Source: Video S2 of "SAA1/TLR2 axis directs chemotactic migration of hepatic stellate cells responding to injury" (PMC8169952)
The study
The authors ask whether serum amyloid A1 (SAA1), a protein made by injured liver, acts on the migration of hepatic stellate cells, and whether the receptor TLR2 is involved. They use mouse liver injury models and cultured cells.

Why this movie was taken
It is the control for the agarose spot migration assay. A small drop of 0.5% agarose is set on the culture plate and LX-2 cells (a human hepatic stellate cell line) are added in suspension around it. Here the spot holds PBS without recombinant human SAA1; a companion movie has SAA1 in the spot. Single panel, grey-scale phase contrast of live cells at 37 °C, with no fluorescent marker. The spot is not labelled; it is presumably the smooth area on the left, with the cells on the right. The printed clock (apparently h:min:s) runs from 0 to 39:52:02, about 26 min per frame over 93 frames. Scale bar 100 µm. The video number is inferred from file order and the cited text.

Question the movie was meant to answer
How do LX-2 cells behave over time around, and at the edge of, an agarose spot that contains no SAA1?

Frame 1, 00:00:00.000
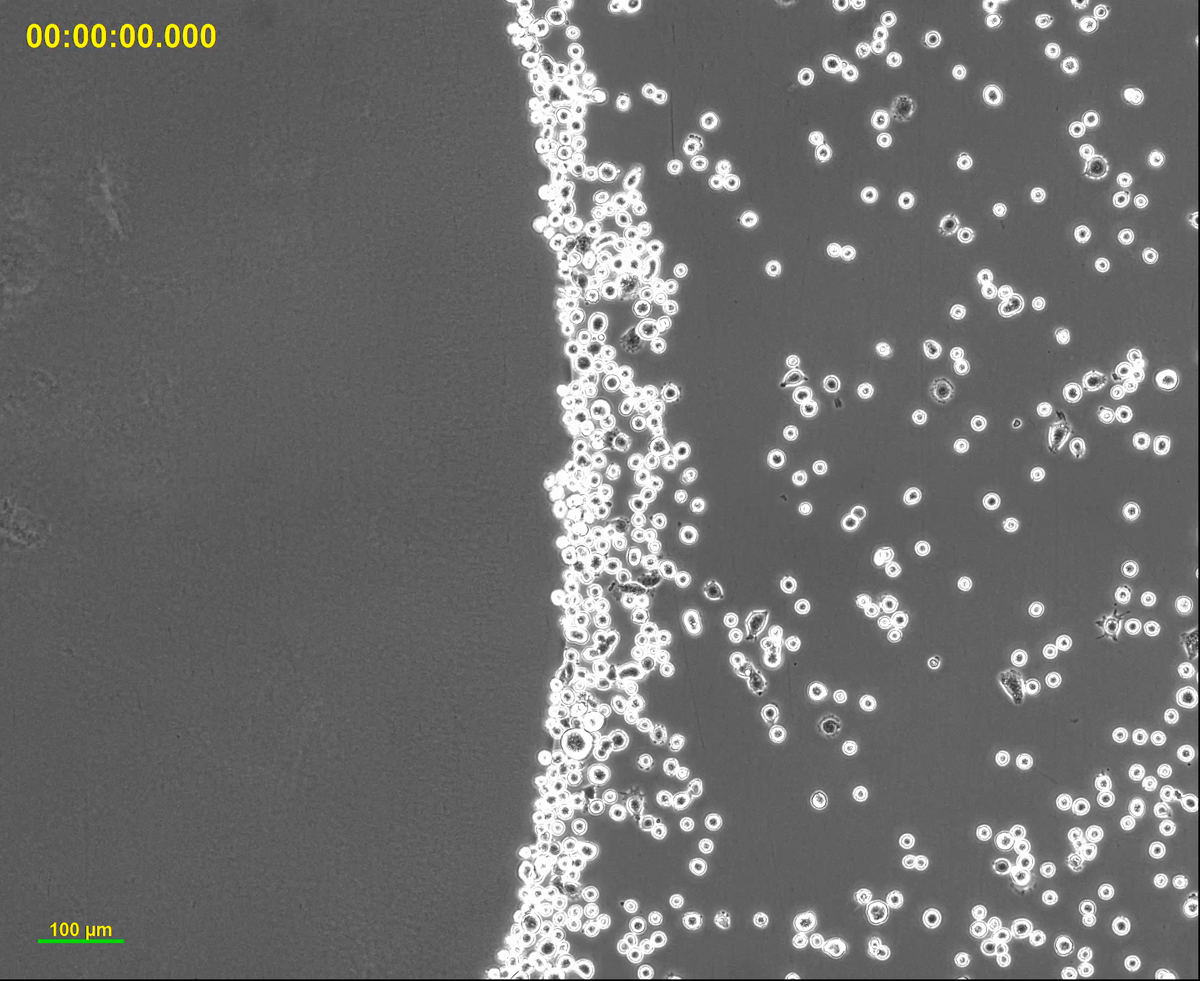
Hepatic stellate cells sit beside the liver sinusoids and store vitamin A at rest. After injury they activate into contractile, matrix-making myofibroblasts that move to damaged sites, and LX-2 is a human line that already resembles the activated form. Such cells crawl by extending actin-driven protrusions, gripping the substrate through integrin adhesions and pulling the rear forward. Agarose offers integrins almost nothing to bind, so in spot assays generally, cells enter mainly by squeezing between gel and plastic. With only PBS in the gel there should be no SAA1 gradient, so the movie tests how far spreading, crowding and unguided motility alone carry cells, the baseline for judging any attraction through a receptor such as TLR2.

At this point the cells have settled but barely attached. Most are still rounded, with the bright phase halo of tall cells whose cortical tension has not yet yielded to adhesion. A few are already flattening into darker, granular, angular or ruffle-edged shapes, so the plastic supports attachment. Cells crowd several deep along the spot's presumed border and lie sparsely beyond it. As the clock has just started, this band probably reflects cells sliding off the gel's slope during seeding, not attraction. No cell is visible inside the spot.

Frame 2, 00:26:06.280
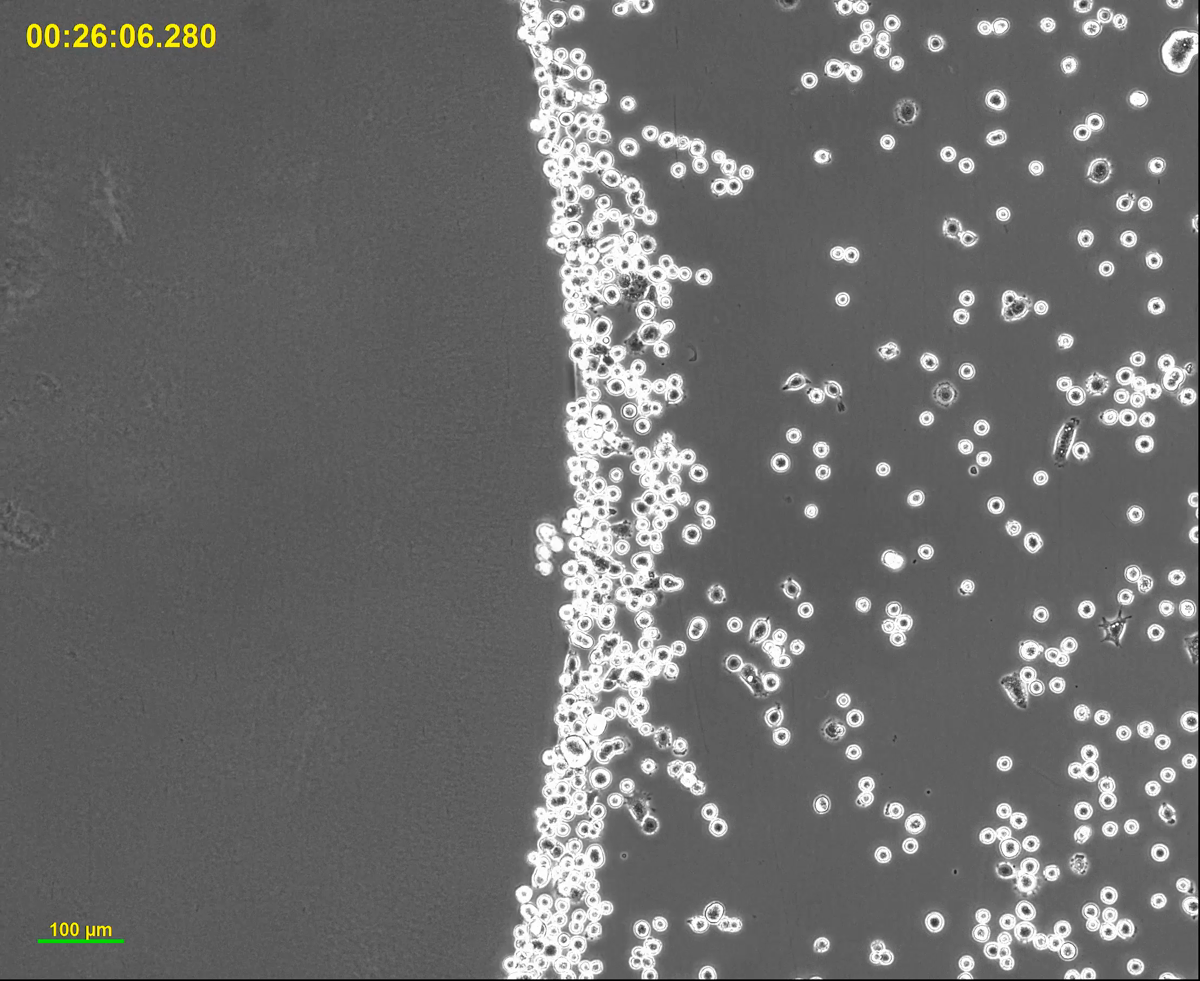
Adhesion is starting to sort the LX-2 cells: those that grip the plastic hold their place and polarize, while those that do not are still carried about. Flattened cells stay almost where they were, and one away from the border has narrowed from an angular shape into a rod. Nearby, a cell has drawn out pointed ends and others show small protrusions, probably as actin pushes the membrane out and new integrin contacts resist cortical tension.

Most cells remain round and haloed. Several single round cells have left their positions beside the band, and short chains of round cells now lie next to it. Moving that far without visible protrusions suggests rolling or drifting in the medium rather than crawling.

A small clump of very bright, round cells now overhangs the spot's edge. It is probably loose cells resting on the gel's rim, since none has spread; I see no convincing entry beneath the agarose.

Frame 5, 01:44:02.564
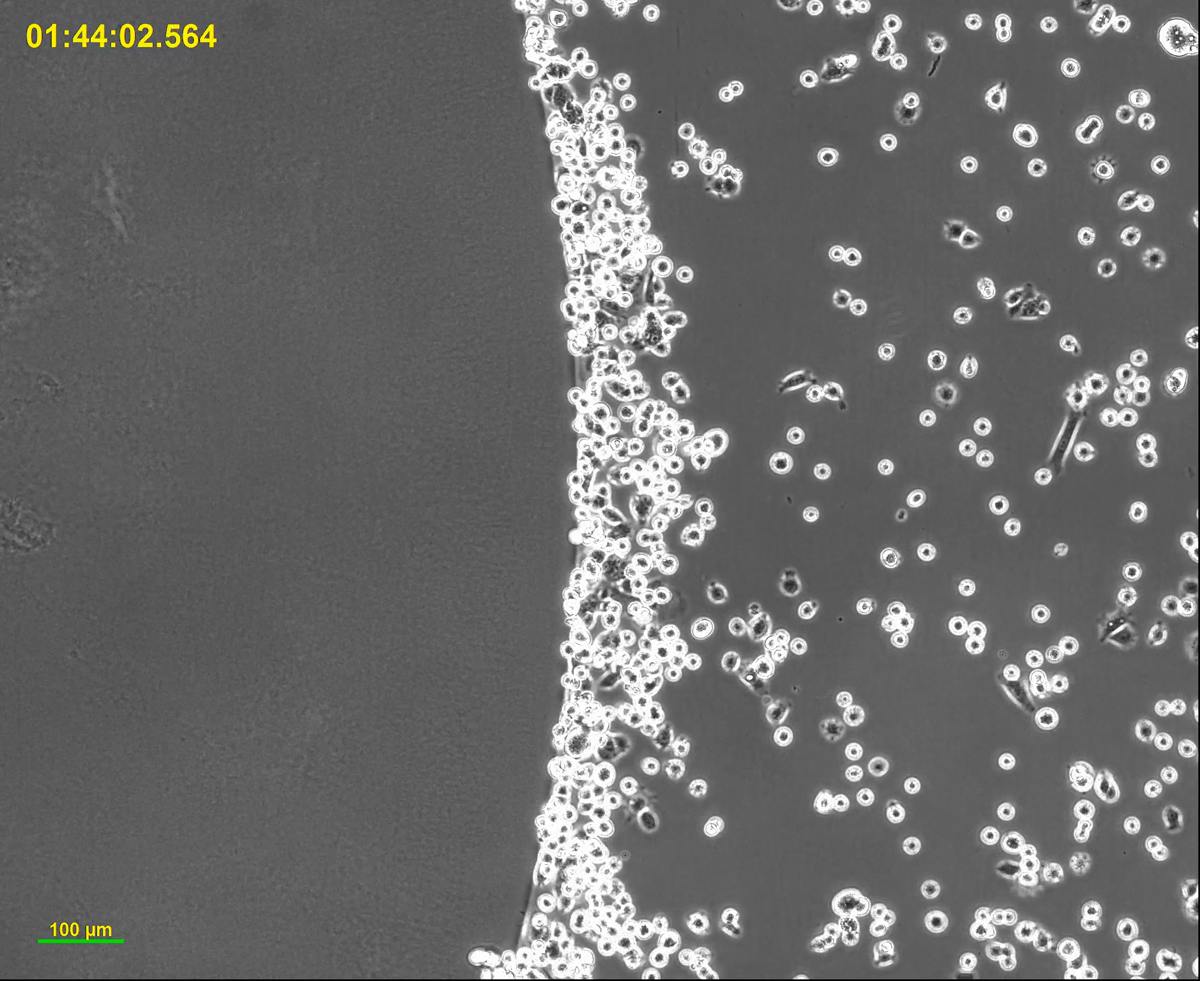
Adhesion is slowly overtaking passive drift, and the LX-2 cells are now spreading more than travelling. More dark, granular, flattened cells show within the crowded band, where a cell's integrins can grip any plastic left free between neighbours. In the open area, the rod-shaped cell has lengthened by roughly a third while staying in place. Actin-driven extension at its ends, with adhesions holding both, would stretch it this way without net movement.

Most cells are still round and haloed, so attachment is far from complete. Single round cells and small clusters still shift or vanish between frames, whereas spread cells barely move. The loose chain beside the upper band gathered into a compact group early on, and a cell there has since begun to flatten.

The clump overhanging the spot was gone by the 52-minute clock reading, which supports loose resting rather than entry. Round cells at the band's lower end now reach past the rim, but they have not spread. I see no cell crawling into the spot.

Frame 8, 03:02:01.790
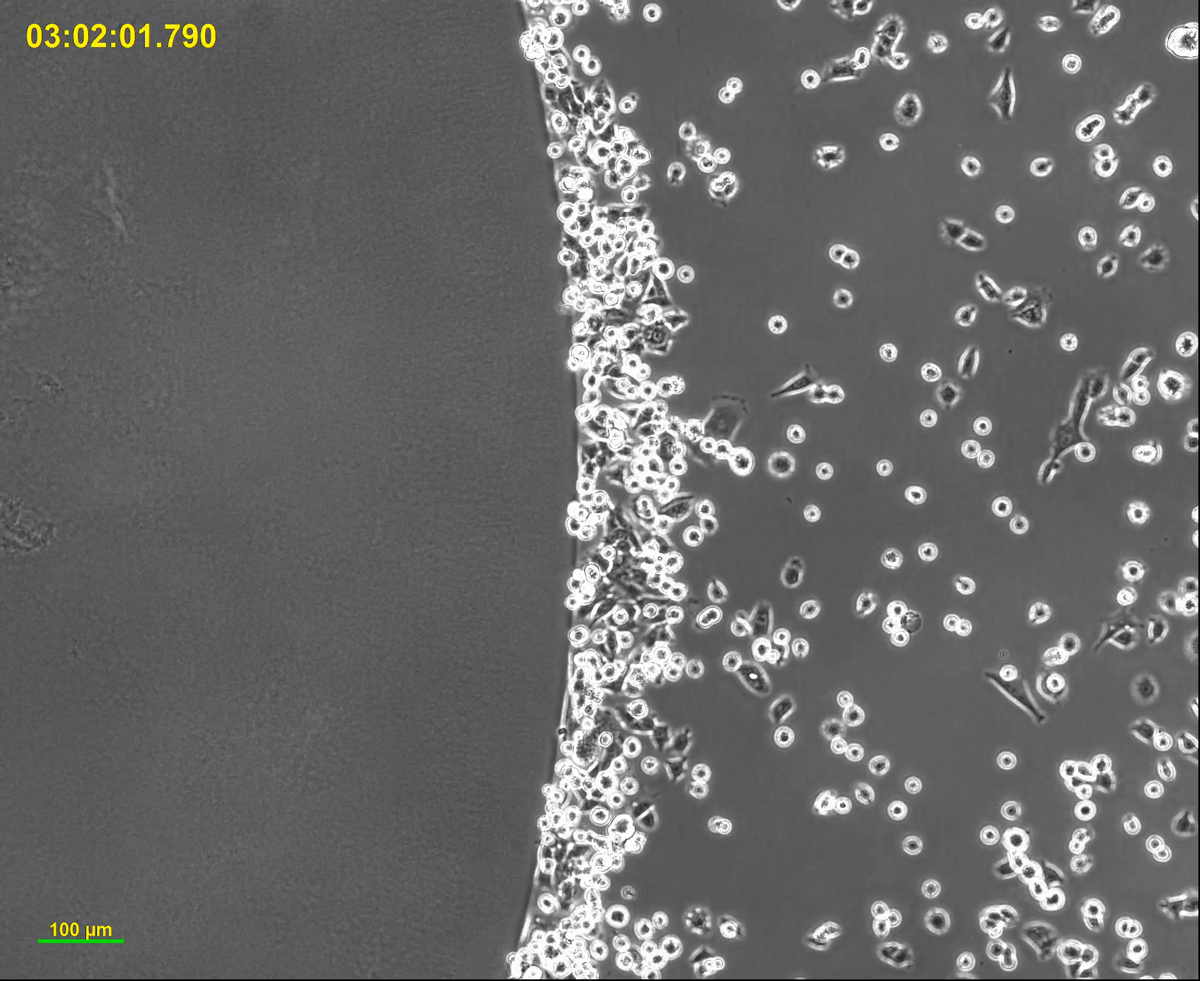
Spreading now speeds up, especially in the crowded band, where many tight, haloed cells have given way to dark, angular or spindle-shaped ones. As integrin contacts mature, actin-driven protrusion probably overcomes cortical tension and flattens the cells into the gaps. Loose cells drifting off may also thin the band.

At the band's outer margin, one cell has opened a broad, thin, fan-like sheet onto bare plastic. It first showed by the 02:10 reading and widened afterwards. This looks like a lamella, and it faces away from the spot, toward free adhesive surface.

In the open area, two cells have become tapered spindles with little net travel. The former rod is now part of a longer, kinked, broader profile that may include a neighbour joined end to end. Many cells there remain round, so attachment is uneven.

The round cells overhanging the rim at the band's lower end have mostly gone, again suggesting loose resting. No cell has visibly entered the spot.

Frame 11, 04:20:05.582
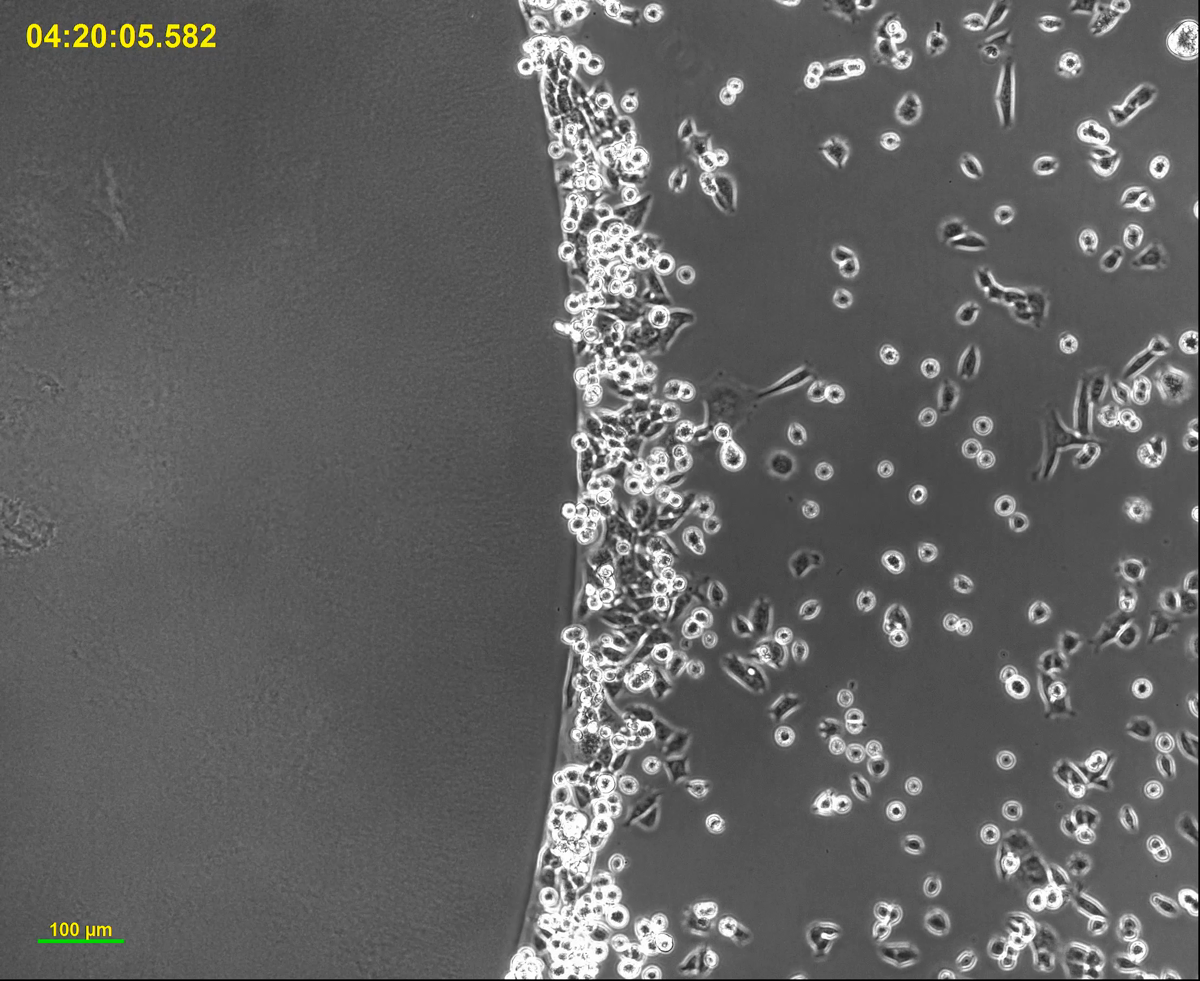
The LX-2 cells are now mostly anchored, and adhesion is giving way to shape remodelling. In the band, more rounded cells have flattened into angular or spindle forms. Along its upper rim, elongated cells lie parallel to the gel edge, probably guided by that barrier. Cells at the outer margin point tapered ends toward open plastic, and the fan-shaped cell has thinned further, consistent with continued lamellar spreading.

In the open area, many small round cells have become lemon-shaped with two pointed ends, an early step in polarizing, while staying in place. The kinked profile has resolved into a rod and a branched flat neighbour, supporting the idea that it was two cells.

Attachment is also released and regained. Far from the band, one small angular cell became a smooth sphere by 03:28, a tight pair at 03:54 and was flattening again by 04:20, which best fits a mitosis completed in about an hour, though no chromosomes are labelled. Elsewhere a tapered spindle lost its shape between 03:28 and 03:54, leaving a large, bright round cell still undivided at 04:20; mitotic entry or lost adhesion could explain it. I still see no cell inside the spot.

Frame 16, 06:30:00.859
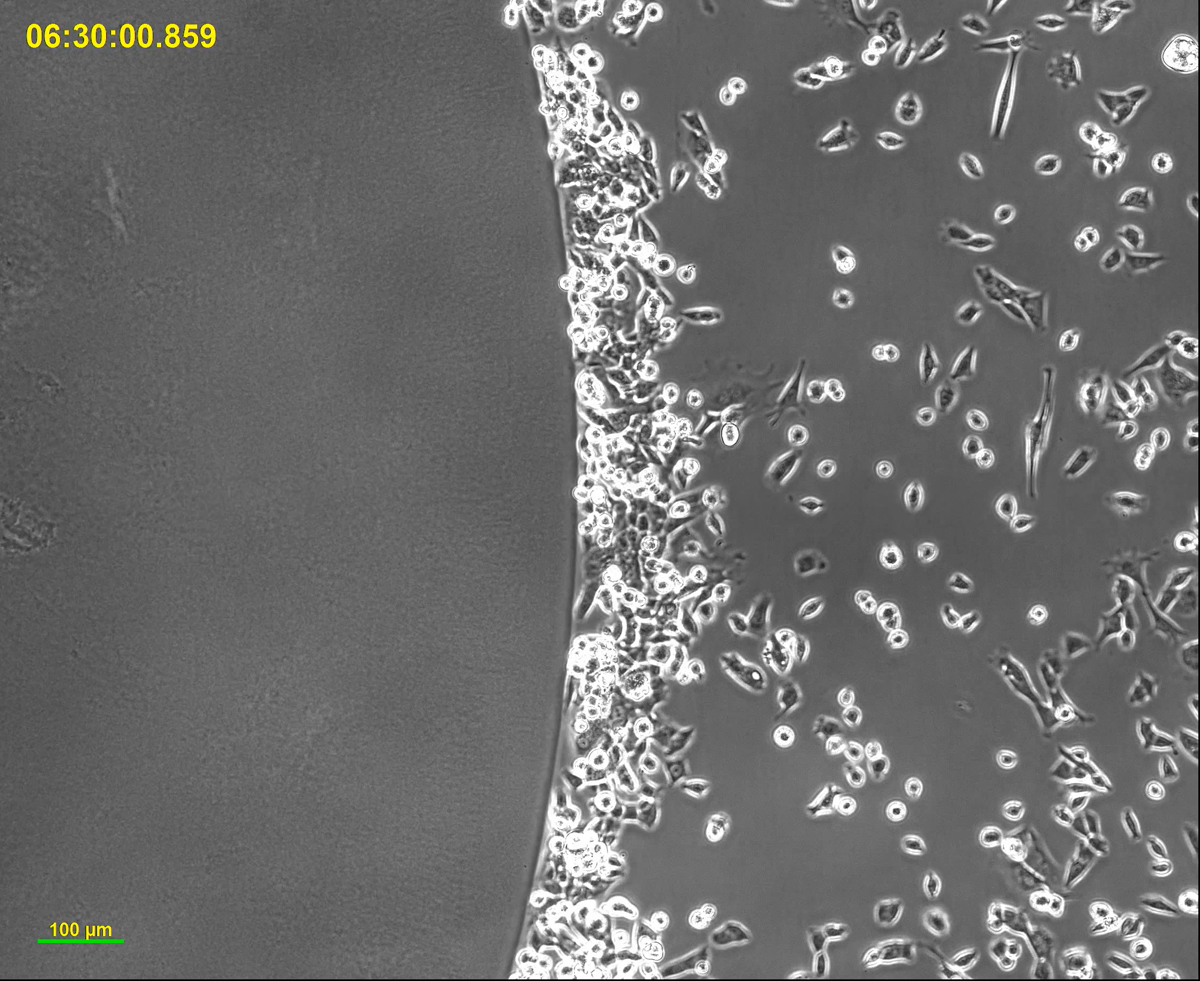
Individual LX-2 cells are now moving from simple spreading to front–rear or bipolar shape, probably as actin protrusion concentrates at a few sites and contractile tension pulls in the sides. Just outside the band, a dark, disc-like cell stayed nearly circular until 05:12, then drew out into a spindle without leaving its place. Farther out, the branched flat cell became a spindle about 110 µm long by 05:38 and 150 µm by 06:30, where a second slim cell may overlie it. The large cell that had rounded at 03:54 flattened again by 05:38 and became elongated by 06:30 without leaving a clear pair, so rounding alone does not prove division.

The fan-shaped cell has kept widening its thin, ragged-edged lamella, and a similar sheet now emerges from the band lower down. Both face open plastic, where adhesive space is free; outward spreading from crowding needs no chemical attractant.

Rim-parallel alignment in the upper band cannot be judged at 06:30, because halos brightened over the whole field after 06:04, a focus shift rather than mass rounding. Round cells also persist in the open area, so attachment remains uneven. The gel edge still holds: no cell is visible inside the spot.

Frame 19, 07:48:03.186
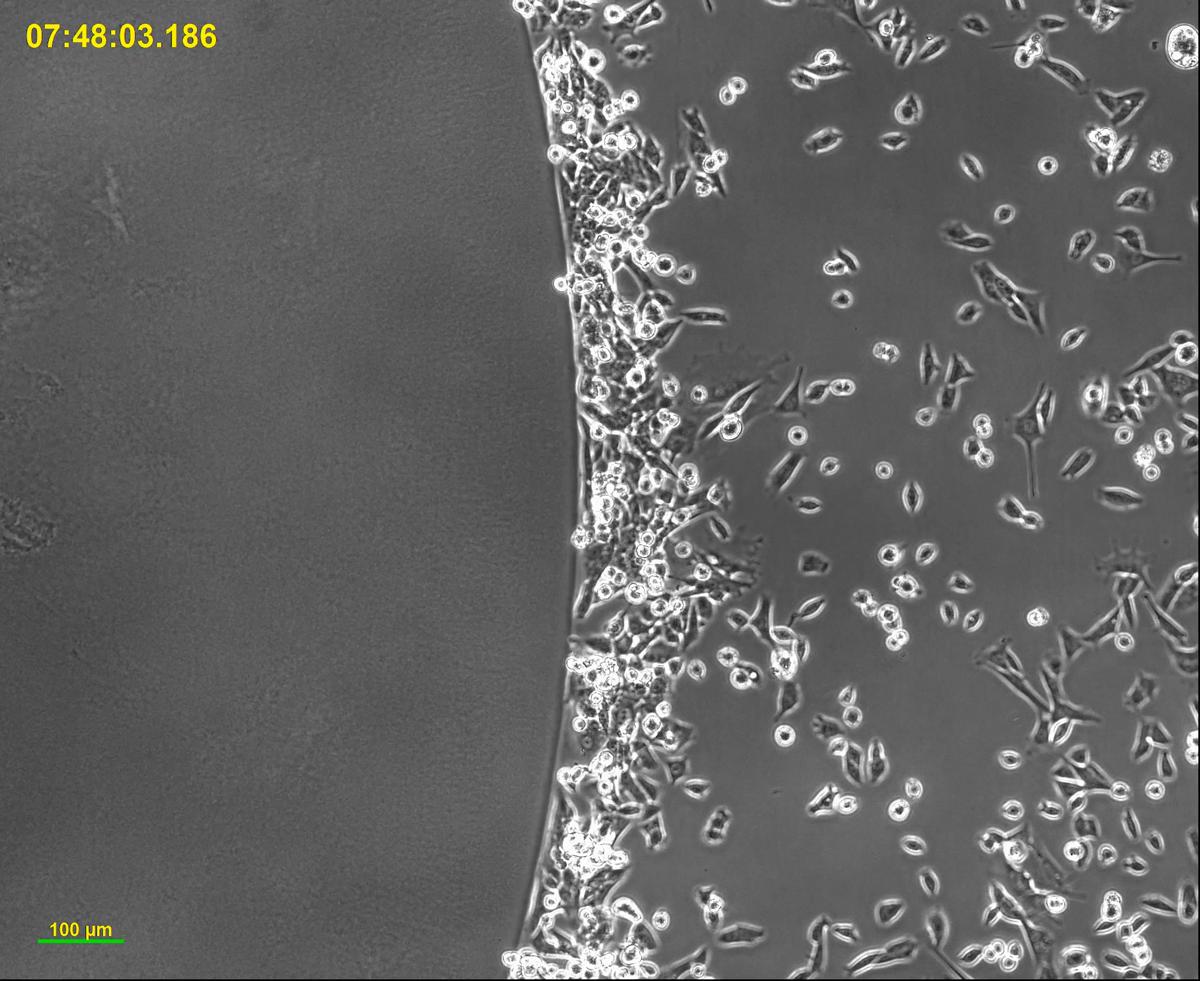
The LX-2 cells are now spreading together in the band, while outlying cells show that an elongated shape is still easily lost. More of the band is dark and angular, with fewer haloed cells. From its outer margin, several tapered cells and the lower ragged lamella push farther onto bare plastic, and the upper fan still spreads its thin, wavy edge. Free adhesive surface and crowding are enough to explain this outward bias.

In the open area, two neighbouring round cells have drawn out into spindles. A long spindle near the upper edge of the field collapsed into one bright sphere at one end of its former length between 06:56 and 07:22, while a flat neighbour beside it elongated. An elongated cell near the band rounded up just as quickly by 07:48, with a second round cell beside it, and a lemon-shaped cell farther out became a smooth sphere by 07:22. Losing grip at one end, so that cortical tension recoils the cell, or entering mitosis could each do this; none is clearly a pair of daughters yet.

A flat body with a thin tail now lies beside a separate short spindle, so the 150 µm spindle was two overlapping cells. A blurred round cell over the spot at 06:56 only was probably floating; none has entered.

